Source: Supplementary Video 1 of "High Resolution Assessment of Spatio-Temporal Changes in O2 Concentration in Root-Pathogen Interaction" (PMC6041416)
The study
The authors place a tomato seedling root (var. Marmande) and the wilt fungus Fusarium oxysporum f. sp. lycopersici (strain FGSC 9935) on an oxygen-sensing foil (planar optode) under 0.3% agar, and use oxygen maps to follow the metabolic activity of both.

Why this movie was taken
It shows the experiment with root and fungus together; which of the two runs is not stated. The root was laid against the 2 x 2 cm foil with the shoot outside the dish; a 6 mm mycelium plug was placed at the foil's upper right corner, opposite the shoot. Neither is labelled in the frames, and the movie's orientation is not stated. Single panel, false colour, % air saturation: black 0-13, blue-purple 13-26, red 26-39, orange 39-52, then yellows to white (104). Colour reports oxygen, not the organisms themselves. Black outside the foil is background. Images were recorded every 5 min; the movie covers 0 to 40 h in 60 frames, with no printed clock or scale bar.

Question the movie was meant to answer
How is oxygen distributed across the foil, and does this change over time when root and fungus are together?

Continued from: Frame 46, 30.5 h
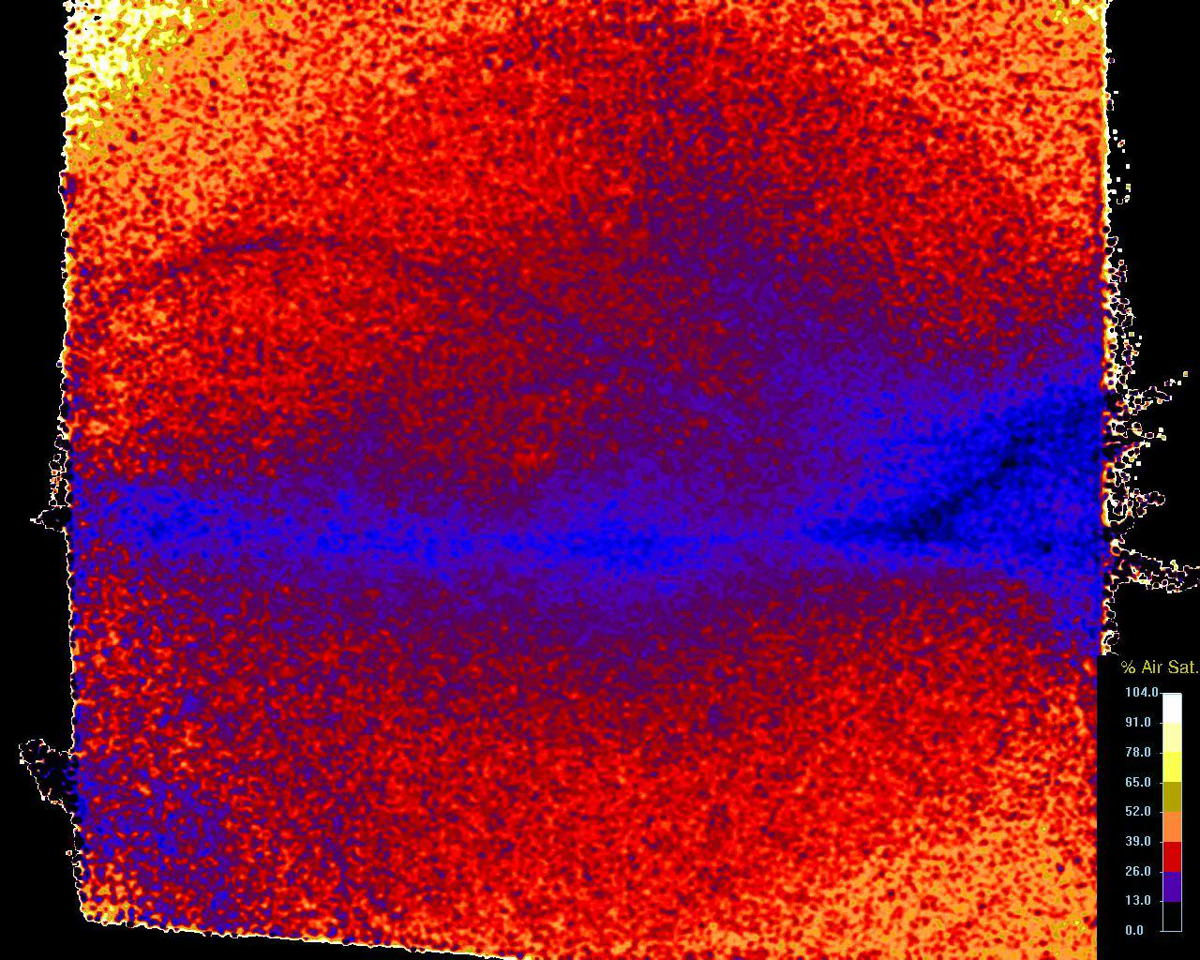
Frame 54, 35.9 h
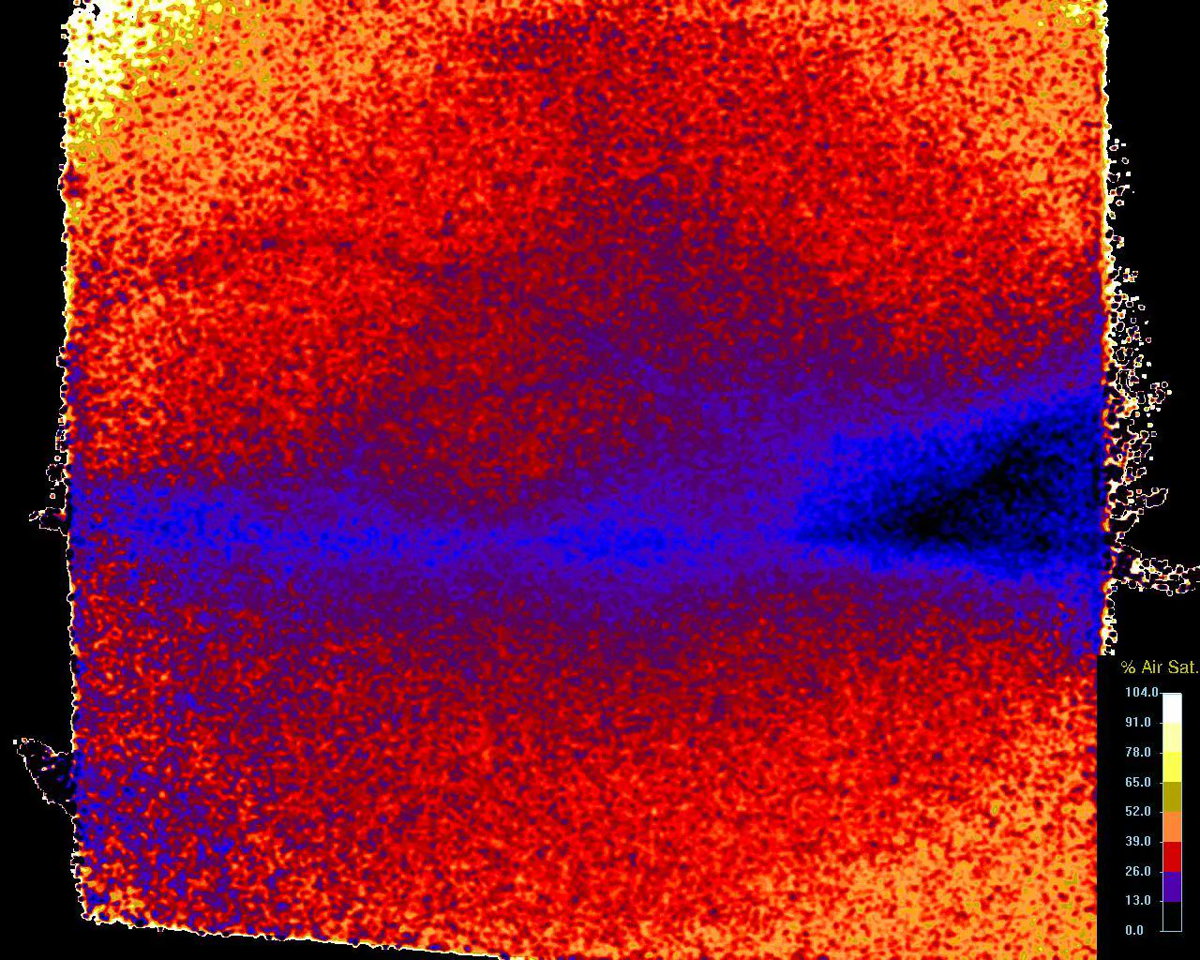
Oxygen demand is now concentrating at the plug-side spur instead of advancing with a travelling fungal front. The merged wedge deepens largely in place: oxygen below 13% air saturation first thickens along the thin line and spur base, then fills much of the agar between line and main root, most clearly from 35.3 to 35.9 h, and its area grows from about 7 to 11 mm². The wedge's fungus-facing and opposite sides barely move, so existing cells are probably respiring harder or becoming denser. Only its tip spreads, with the sub-13% core reaching about 1.3 mm farther along the main root, away from the plug's side. *Fusarium* hyphae branching on root exudates, or growing along the root surface, could do this, as could a root defence response; the map cannot separate them or prove penetration.

The main root's central and far stretches stay near 13-26% or shallow slightly, so the deficit remains local. Away from the root, the fungal ring's other arm weakens, consistent with sparser or less active hyphae there.

A faint line now appears to continue the arc toward the wedge, supporting a long lateral root that may arise near it.

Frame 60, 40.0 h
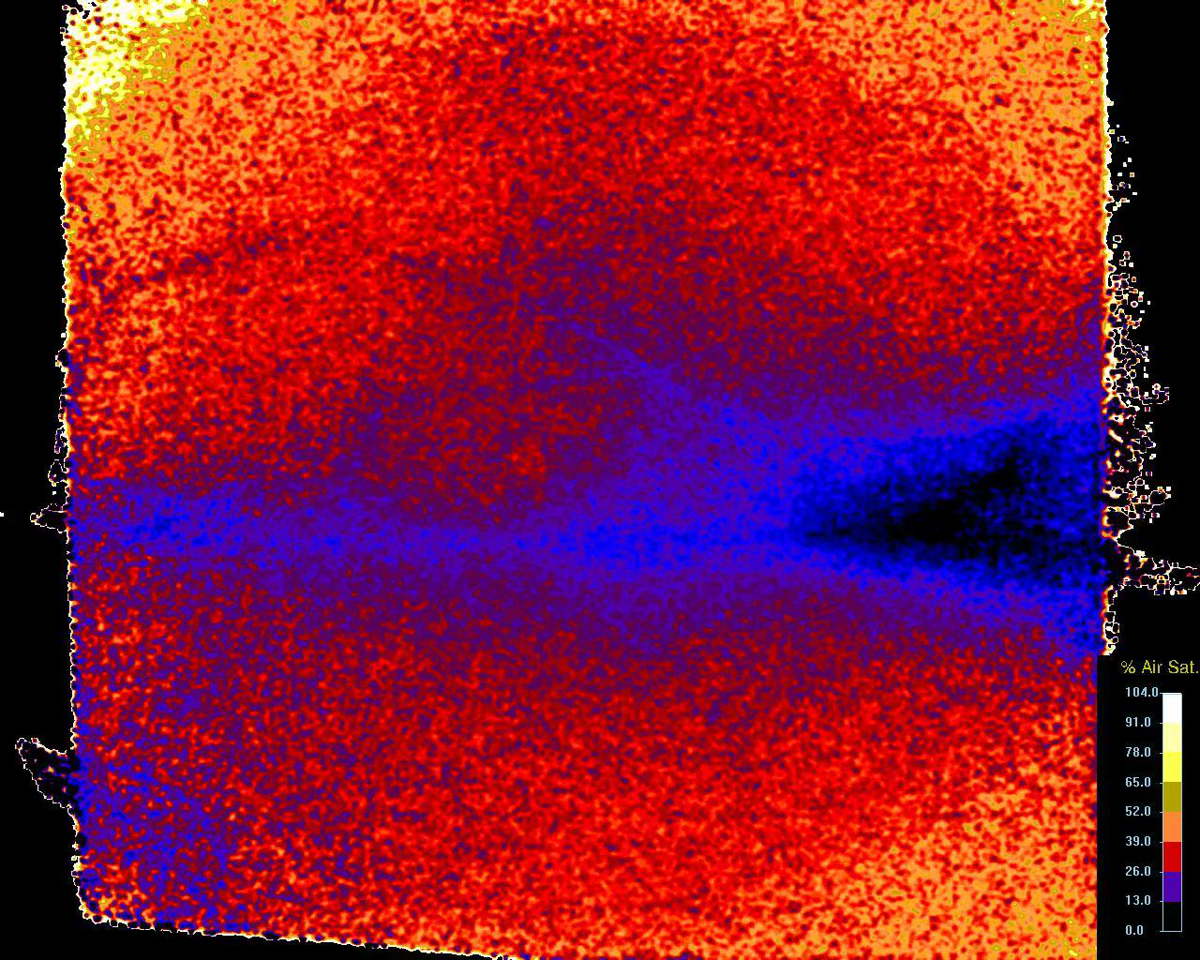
The root and fungus end the movie sharing one persistent oxygen sink, whose demand is shifting onto the main root itself. The wedge around the plug-side spur stays largely below 13% air saturation. Its fungus-facing side recedes by a few tenths of a millimetre, while its opposite side spreads roughly half a millimetre across and beyond the main root, and its tip advances a similar distance along it. Hyphae may be reaching and colonising the root surface, leaving less active mycelium behind, but increased root respiration or a defence response would look similar, so infection remains unproven.

The main root deepens slightly beside the wedge yet shallows a little in its far stretch, while distant agar stays level, so this demand is local and no shared change of the whole foil explains it.

The line continuing the arc sharpens to meet the wedge, strengthening its reading as a long, respiring lateral. Over 40 h, the deepest hypoxia has thus moved from the probable inoculum to the root, leaving the older colony's agar reoxygenated.

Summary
Root and fungus compete for oxygen that slow diffusion through the gel can only partly replace, so the map shows the balance of uptake and resupply. At 0 h the root is the main sink, with cores below 13% air saturation, but it weakens over the first 7 h. From about 3 h the probable inoculum draws oxygen down, and by 10.8 h it is almost uniformly below 13%. Oxygen readings over the whole foil step up at about 8 h and fall back between about 16.5 and 21 h, with no matching change in how far the root's central stretch lies below its surroundings. From about 14 h oxygen returns behind the fungal front, leaving by 18.3 h a crescent of strong uptake facing the root, probably younger hyphae. Gradients from both organisms overlap by 19.7 h. The fungal sink merges with the depleted zone around the plug-side spur, probably a lateral root, by about 29-30 h. That shared zone deepens to 35.9 h, spreads along the main root and persists at 40 h, while the oldest colony region is reoxygenated. Contact and infection were not directly visible.

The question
Oxygen is distributed very unevenly, and the pattern changes strongly. It is lowest along the root at 0 h, in the probable plug corner at 10.8 h, in a root-facing crescent at 18.3 h, near the spur at 25.8 h, and in a wedge joining spur and main root at 40 h. Agar far from both sinks stays better oxygenated, and one corner stays closest to saturation. The movie answers the question clearly for distribution and change. It answers only partly which organism is responsible: neither is visible, there is no single-organism control here, and plug identity rests on timing and position. Shared shifts of the whole foil also mean that an absolute rise or fall over the root cannot by itself be read as a change in root respiration.

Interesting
1. The fungal sink travels as a ring. Its rootward part and the arm away from the root both move about 0.3 mm per hour between 18 and 26 h, so the expansion looks radial rather than drawn to the root. In other work *F. oxysporum* hyphae do redirect growth toward root-released peroxidases [PMC7567819]; this map cannot resolve such turning. By 40 h the oldest corner holds more oxygen than at 0 h, so mycelium there may be starved, dormant or dead. I am fairly confident of the pattern, less of the cause. Tagged *Fusarium* with viability staining, or added nutrients behind the front, would test it.

2. The whole foil, including its far corners, reads higher from about 8 to 17 h, then returns by 21 h to near its earlier level. The main root looks weak and then strong again mainly because of this: its central stretch stays about 20 points below the nearby agar through the rise and plateau, then slips to about 15 by 40 h. Temperature, lighting, resupply or the sensor could be responsible. A strict daily rhythm would predict another rise near 32 h, and none appears. The pattern is clear; the cause is not. Foils with agar alone and with root alone, with logged temperature and light, would test it.

3. Lasting hypoxia centres on the spur and then spreads along the main root, while the fungal arm away from the root fades. Other work describes *F. oxysporum* entering through lateral root emergence sites or wounds [PMC12066115], so hyphae may gather there, or root defence may raise oxygen use. The localisation is clear; the mechanism is uncertain. Fluorescent hyphae, reactive-oxygen probes and non-pathogenic strains could separate these.

